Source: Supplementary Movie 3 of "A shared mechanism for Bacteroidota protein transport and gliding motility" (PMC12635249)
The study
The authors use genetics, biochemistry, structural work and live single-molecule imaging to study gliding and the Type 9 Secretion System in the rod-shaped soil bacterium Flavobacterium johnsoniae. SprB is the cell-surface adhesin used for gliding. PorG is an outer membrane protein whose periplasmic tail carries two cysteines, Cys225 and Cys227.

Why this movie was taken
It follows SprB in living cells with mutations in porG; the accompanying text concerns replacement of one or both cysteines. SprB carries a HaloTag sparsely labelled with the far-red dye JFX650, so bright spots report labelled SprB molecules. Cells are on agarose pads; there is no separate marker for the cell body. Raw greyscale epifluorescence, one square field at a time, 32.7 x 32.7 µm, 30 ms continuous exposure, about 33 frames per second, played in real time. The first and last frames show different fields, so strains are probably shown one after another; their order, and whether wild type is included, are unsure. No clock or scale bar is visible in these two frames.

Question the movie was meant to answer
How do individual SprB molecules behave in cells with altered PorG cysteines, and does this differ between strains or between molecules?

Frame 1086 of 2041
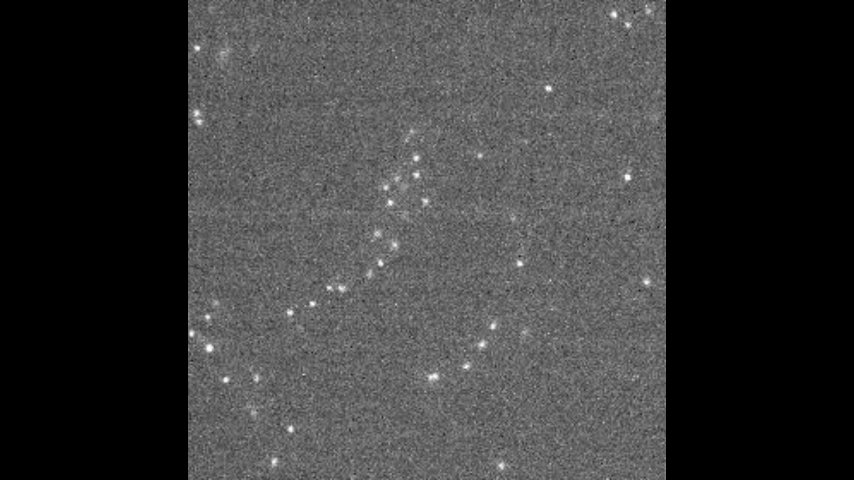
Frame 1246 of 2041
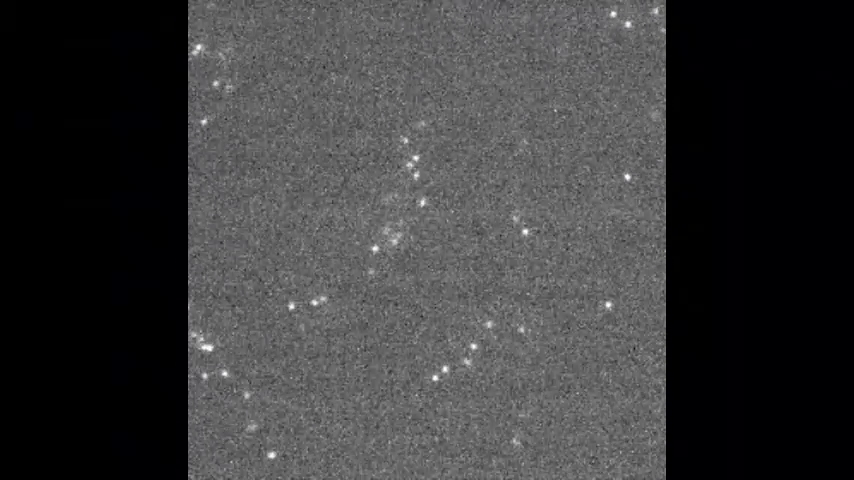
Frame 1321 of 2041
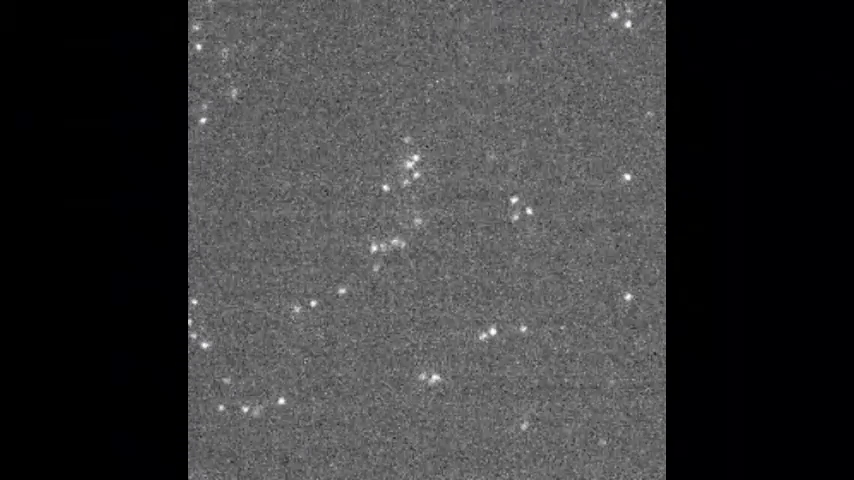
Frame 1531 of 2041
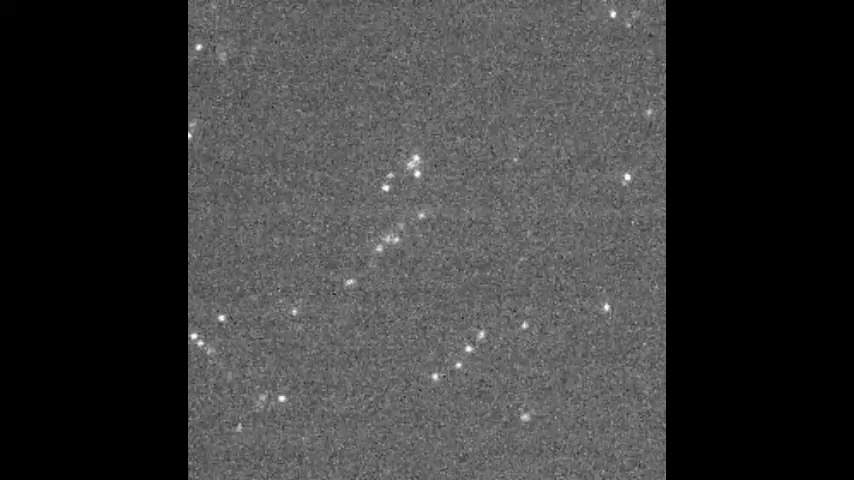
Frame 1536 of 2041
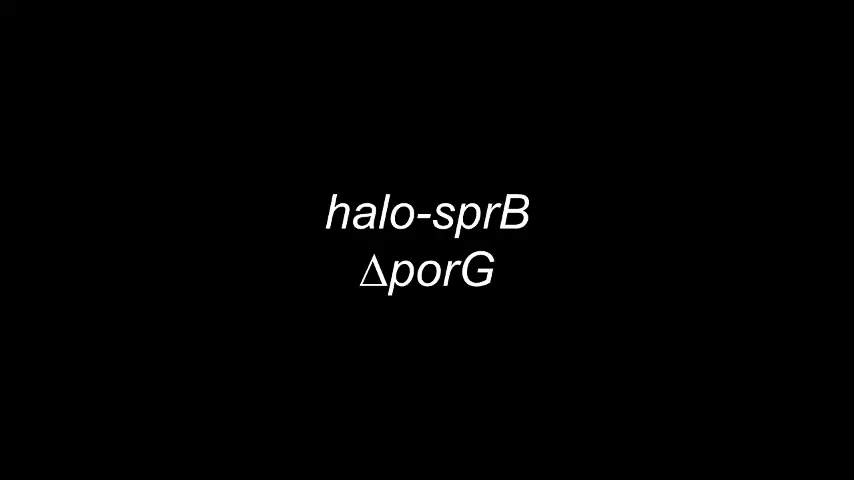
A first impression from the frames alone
Driving seems to be patchy from cell to cell in a genetically uniform double mutant. Seen: over about 13 s some presumed cells shuttle SprB repeatedly, while in others followed SprB jumps at random or holds still without entering a sustained run. Inference: the state may belong to the cell rather than the molecule. For example, above a threshold number of assembled PorG-ring complexes the whole track would run, and below it the track would fail. Chance is the main alternative, since several cells show only one or two labelled SprB.

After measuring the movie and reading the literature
Gliding adhesin runs in some mutant cells only
In the one filmed field of bacteria lacking both PorG cysteines, the gliding protein SprB shuttled steadily in 8 of 16 measurable cells and moved randomly in 7, most likely because the randomly moving copies had not been exported to the surface; whether this is a property of whole cells could not be settled.

What cannot be settled comes first. The claim that driving is a property of whole cells needs cells with several mobile molecules. Only 2 of 18 outlined cells have them most of the time. If both are pure, chance gives P of 0.024-0.048; if one wandering spot in cell b is a diffuser, P rises to 0.14-0.38. There is one double-mutant field, no cell-body marker and no surface-only label.

The observation itself stands. SprB, the adhesin that lets Flavobacterium johnsoniae glide, shuttles pole to pole in the right-edge cell, the diagonal row, three lower-left cells and two others, and jumps erratically in the cell beside the central chain, two other lower-left cells and several more. A step-to-step correlation away from the poles scores 8 of 16 cells as driven (0.55-0.95), 7 as undriven (-0.29 to 0.15) and 1 as ambiguous. The same score gives 11 of 12 for C225S, 6 of 7 for C227S, and 0 of 10 for cells lacking PorG; the two single-mutant exceptions are crowded but show runs. With automatic outlines, wild type has 7 of 9 regions driven and none undriven, and export-blocked delta-sprF has 0 of 13 driven. That automatic version misses driven cells in crowded or slow fields.

The track-threshold reading is not favoured. The undriven molecules are not stalled: they move randomly at an apparent 0.5-0.8 um2/s or more, with step correlations inside the range of the strain lacking PorG. The source paper states that SprB export is partial here and that this very movie contains more rapidly diffusing, non-exported periplasmic SprB. Figure 4h leaves these molecules out by editing; Figures 1e and 3e and Supplementary Figure 7 give no per-cell distribution. The two kinds of motion and their likely cause are therefore already in print. Periplasmic location remains inferred from mobility; brightness does not separate the classes.

What remains new is small: a count of cells in one field, and a possibility that failing export is shared within a cell. Sparse labelling can explain it, because a cell with one visible molecule must look pure: the driven cells a, e, h and j show a second mobile spot in only 3-4% of frames. I put whole-cell export at about 30%. Searches found no report of on-off cells for Type 9 export; such cells are known for another secretion system (opening only).

A denser label plus a surface-only HaloTag dye, scored per cell over several fields, would decide it.

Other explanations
1. Chance from sparse labelling. Molecules are exported or not independently, and cells with one visible molecule must look pure. For: only 2 of 18 cells have several mobile molecules most of the time, and purity is not significant if b holds one diffuser. Against: P 0.024-0.048 if b and n are pure. About 65% as the account of the cell-to-cell pattern.

2. Track fails in whole cells (the first reader's threshold model). For: driven and undriven cells lie side by side. Against: (inference) losing drive should leave exported SprB slow or stopped, as the authors describe for sprF and gldK C343S mutants, while here it moves fast and randomly as in export-null fields; the authors conclude adhesin movement does not need the PorG-GldK link. About 7%. A threshold acting on export remains possible and untested.

3. Dead or de-energised cells retaining SprB. For: no viability marker. Against: 17 of 19 scored cells in the single-mutant fields are driven, and the other 2 show runs; those are different preparations, so this is weak. About 10%, overlapping with whole-cell export failure.

4. Sampling, linking or overlap artefact. For: every 4th frame only; automatic outlines merge neighbours. Against: both patterns are visible in kymographs without linking, and the same code scores C225S and delta-porG oppositely. Below 5% for the two kinds of motion.

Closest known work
PMC12635249 (source, opened): nearest. Same movie, same two motions, same account of the diffusing one. Left as new: only the cell count in this field (8 driven, 7 undriven, 1 ambiguous of 16) and the unproven possibility that export is shared within a cell.

PMC8986121 (opened, passages): GldL mutations separate SprB secretion from SprB movement; strain-level, not between sister cells.

PMC9870892 (opened, passages): SprB on one cell can move at different speeds, and wild-type mid-cell reversals are rare; concerns driven SprB.

PMC12239597 (opened, passages): GldJ truncation damages the conveyor, wild-type SprB about 2 um/s; a track defect, other mutants.

PMC10994853 (opened, passages): single-molecule tracking of Type 9 components; no cell-level split found in what I read.

PMC6173691 (title and opening only): ON and OFF Salmonella cells for the SPI-1 type III system; different system, bistable expression.

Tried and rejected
- Purity of multi-molecule cells as proof of a cell-level state: not robust, P moves from 0.024-0.048 to 0.14-0.38 if b holds one diffuser. The earlier liberal P of 0.0002 rested on assumed counts and is withdrawn.
- Straight-line classifier of single detections: missed obvious runs in short cells such as j.
- Whole-track correlation: mixed in pole reversals and mis-linked tracks in b; replaced by mid-cell steps.
- Automatic outlines: merge neighbours in the double mutant (3 of 8 driven), fail on gldK C285S (3 of 15).
- Brightness as an independent marker: driven h, o, p are as dim as diffusers.
- Fixed spots as a sign of cell state: occur beside both motions and in delta-porG.
- Cell s set aside, probably two cells.
- Movies 5 and 6 are structure animations, not opened.

